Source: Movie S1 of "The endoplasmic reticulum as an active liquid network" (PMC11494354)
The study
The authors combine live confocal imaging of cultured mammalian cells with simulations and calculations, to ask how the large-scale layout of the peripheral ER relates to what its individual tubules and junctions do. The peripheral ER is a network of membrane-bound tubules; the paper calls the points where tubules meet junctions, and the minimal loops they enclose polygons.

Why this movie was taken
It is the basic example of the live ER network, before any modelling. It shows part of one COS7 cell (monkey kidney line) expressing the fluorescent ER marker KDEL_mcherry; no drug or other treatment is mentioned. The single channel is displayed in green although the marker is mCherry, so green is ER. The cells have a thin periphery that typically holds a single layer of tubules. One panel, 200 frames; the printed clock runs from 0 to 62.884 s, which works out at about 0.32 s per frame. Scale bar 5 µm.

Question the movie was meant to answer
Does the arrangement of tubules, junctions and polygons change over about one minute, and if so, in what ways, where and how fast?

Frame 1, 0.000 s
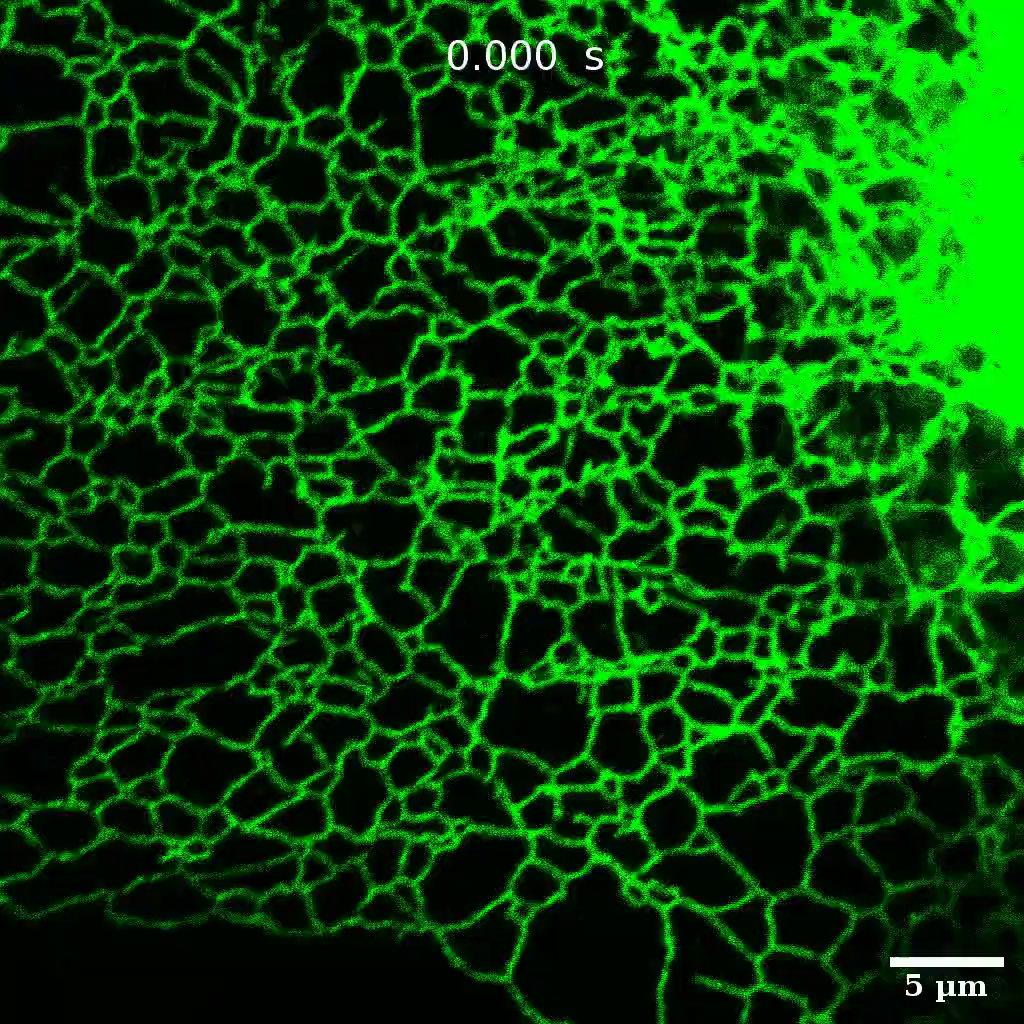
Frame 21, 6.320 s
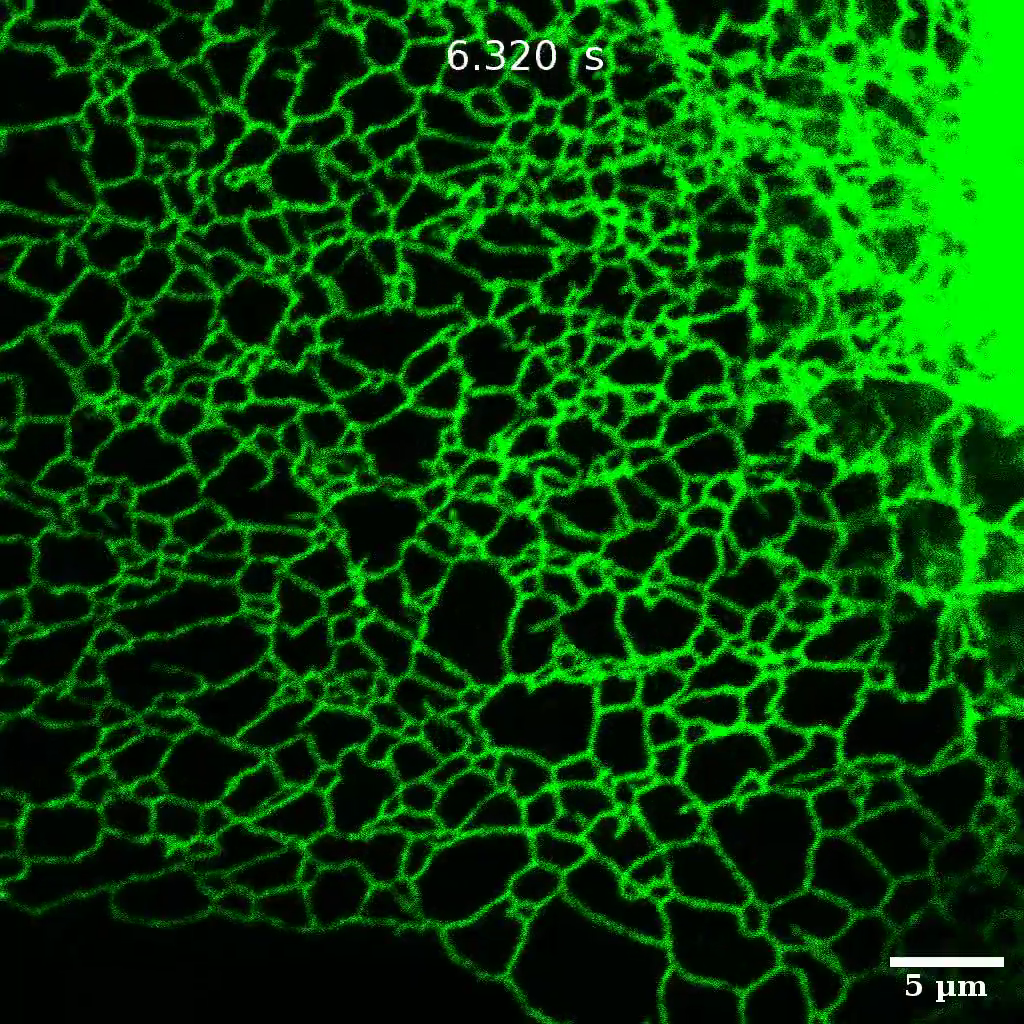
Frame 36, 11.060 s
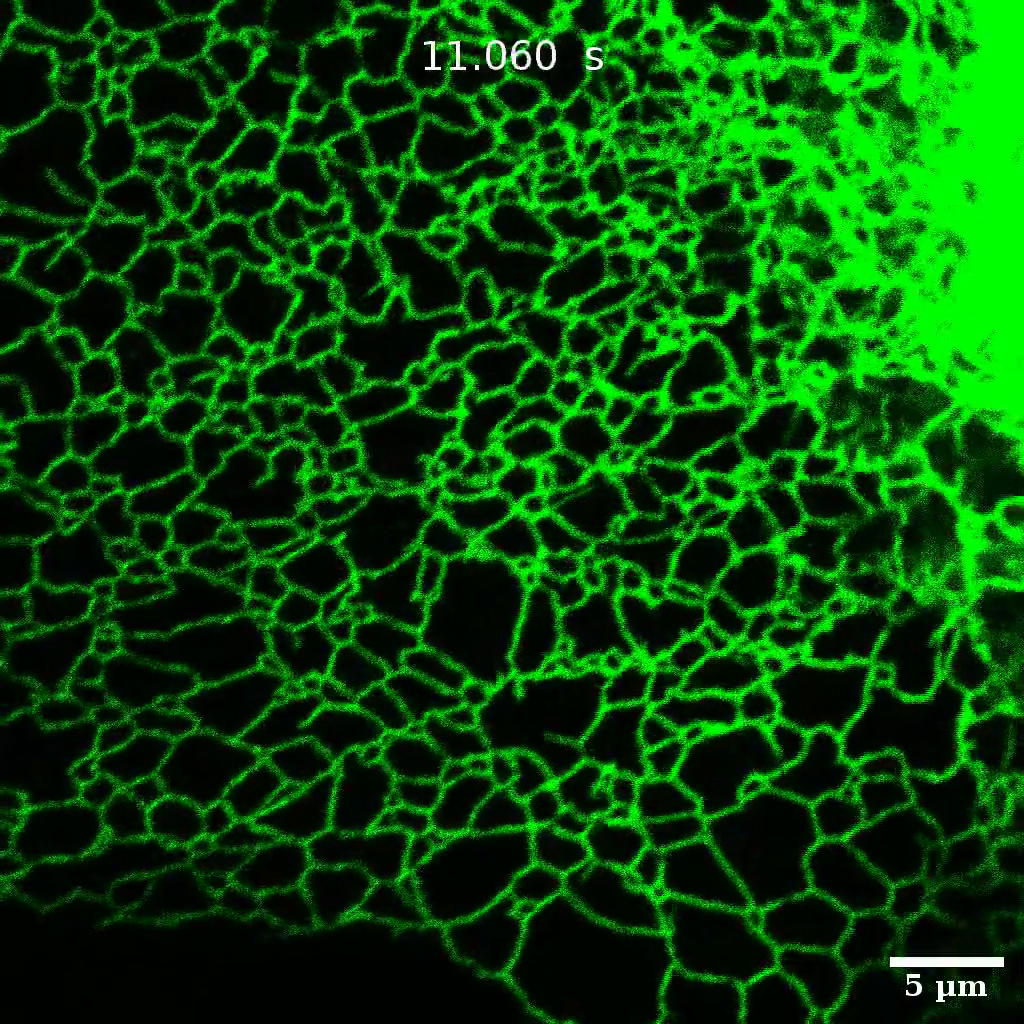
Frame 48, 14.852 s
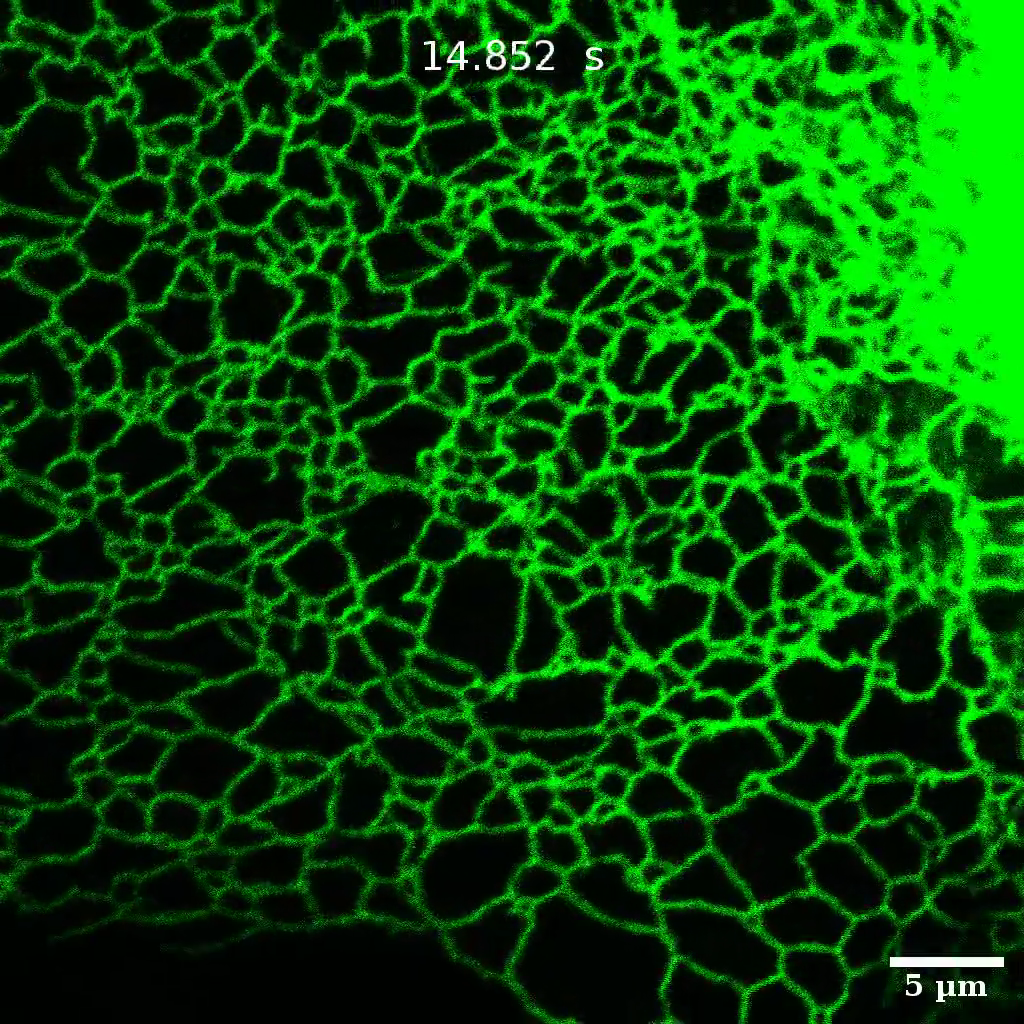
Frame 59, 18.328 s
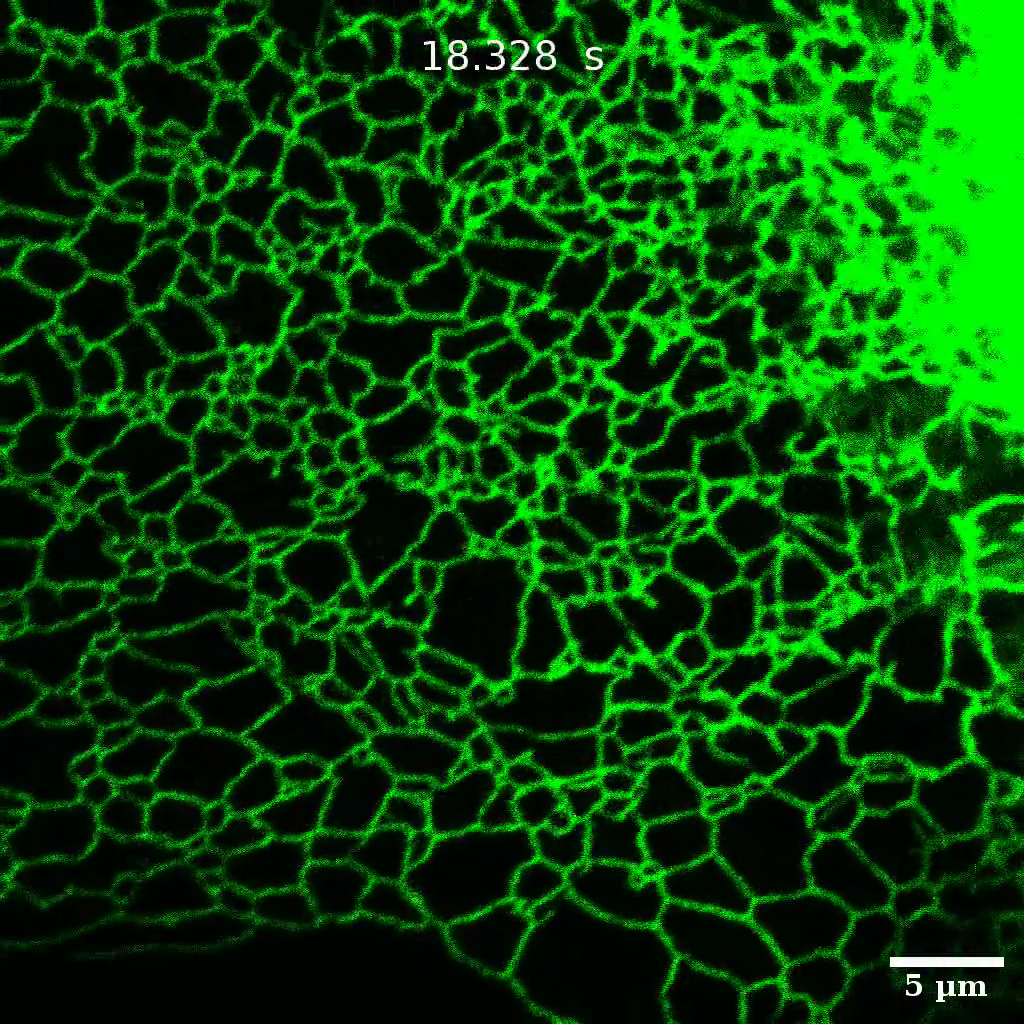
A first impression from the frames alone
A patch of very small polygons condenses into a star-shaped hub that stays in place while its arms change. Seen: from 0 to about 15 s this spot is a mesh of polygons smaller than those around it. By about 23 to 30 s it looks like one thick, bright node. From about 33 to 55 s it is a star with what look like five or more radiating tubules, held within roughly a micron while neighbouring polygons open, rotate and split. By about 57 s it loosens into small loops again. Established: most tubular ER junctions are three-way, and under tension a higher-order junction should split into three-way ones. Inference: the hub may be several small rings closed to below the resolution limit, a tiny sheet or tubular matrix, a contact with a fixed organelle or exit site, or a crossing point of microtubules. A stationary node with exchangeable arms would be a local organiser that tension plus random sprouting does not predict. It may or may not be the mid-network dense patch in the summary.

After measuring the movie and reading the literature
Tiny rings merge into a brief ER star
At one spot in one living kidney cell, several tiny loops of the endoplasmic reticulum closed into a blob about one micrometre wide with several tubules leading from it, which lasted about half a minute and then opened into loops again; it is probably a small, short-lived sheet or tight tubule cluster of a kind already described, but that was not tested.

What could not be tested comes first: one luminal marker, no z-stack and about 0.25 um resolution cannot separate a sheet from a tubule cluster, and no marker shows an organelle or microtubule. The pinned simulation test did not finish, and the unpinned one came out partly against a special structure. Everything below is one event in one cell.

The star itself is real. It lies in the tubular zone near the dense ER (raw x 640, y 225) and is not the dense patch in mid-field, where loops remain open. Until about 28 s the spot is a mesh of small loops. Between about frames 81 and 114 several rings narrow to dark dots and disappear, leaving a filled body. A core fill score, normalised to local tubule brightness, goes from 0.14-0.64 to 0.63-0.89 in frames 97-177, then to 0.31 by frame 193, as a ring reopens. The longest filled run is 29-30 s; no other site in the scanned periphery exceeds 13-15 s. The same measure finds those shorter cases, so it works. Saturation, splicing and drift do not explain it.

Several measurements weaken the first reading. The core was briefly filled near frame 41. Patch area by mask opening was already 3 um2 before the star and fell while it persisted. The arm count depends on radius: three to six close in, five to eight farther out, and a body this wide borders several tubules anyway. It is not unusually fixed: 17-31% of 291 ordinary bright points moved less.

The best explanation, an inference, is a small, probably perforated sheet or tight tubular cluster formed when tiny loops closed. The core changes less over 5-8 s than equally bright pixels elsewhere, against unrelated tubules passing through, with a selection bias.

Plain tension and sprouting remain a serious rival. Blurred unpinned simulations gave filled spots lasting up to 9.6, 20.8 and 41.6 s in three panels. The two longest come from networks slower than COS7 ER; rescaled, the better matched panel gives about 9 s. Area, density and line width were not matched, so duration alone does not refute the model.

The parts of the source paper that were read treat the movie as junction sliding and ring closure; Figs 2 and 5, simulations, were not opened. Nearest known is Schroeder and colleagues (PMC6314542): in the same cell line, confocal "sheets" at the periphery are perforated sheets or clustered tubules with transient holes. What is left is one time course of that known kind.

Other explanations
1. Ordinary tension-driven loop closure with unresolved small loops and no special structure, about 20%. FOR: blurred S2 networks without pinning give filled spots of 20.8 s (bottom right) and 41.6 s (top left, longer than the hub); in the bottom-right panel the 99th percentile of longest runs, 11.2 s, exceeds the live field's 7.6 s. AGAINST: from the caption's parameters those panels have tau about 141 s and 1414 s, against about 60 s for COS7 (Fig. 4); rescaled, 20.8 s is about 9 s against about 30 s. Smaller simulated area, arbitrary line width and unmatched density make this suggestive only.
2. Contact with or wrapping of a fixed organelle, exit site or plasma-membrane patch, about 6%. FOR: centroid stays within about a micrometre; the paper models pinning. AGAINST: 17-31% of 291 ordinary bright points are quieter. Untested: no marker; pinned simulation S4 not completed.
3. Tubules crossing at different heights or out-of-focus ER, about 4%. FOR: a few micrometres from thick ER, no z-stack. AGAINST: neighbouring gaps are black and tubules end in the body.
4. Saturation, drift or encoding artefact: under 1%.

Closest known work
PMC6314542 (opened; Schroeder 2019), the nearest: COS-7 periphery, KDEL luminal marker, STED; regions that look like sheets by confocal are perforated sheets or clustered tubules, with holes that appear and vanish. Same cell line, compartment and probable structure. What is left as new: one time course of a star-shaped patch condensing from resolved rings and reopening, not found in the passages read. PMC6528812 (Nixon-Abell 2016, tubular matrices): tried, not available, so it could contain this and was not checked. PMC8355327 (opened): most Vero junctions have three arms; no hub followed in the passages read. PMC11494354 (source, opened): ring closure and modelled pinning, no hub. PMC5021524 (atlastin, lunapark, reticulons) and PMC13193348 (plant cisternae): abstracts only.

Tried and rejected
Erosion-based peak finding: jumps between lobes, not used for position. Opening-based patch area: does not single out the star phase, not used as evidence for it. First simulation script failed on scale-bar detection; the rerun used scale bars read by eye and finished three S2 panels, not S4 or S2 top right. Mid-network dense patch as the same object: rejected. Strong anchoring: not supported. A fixed arm count: rejected as radius-dependent.

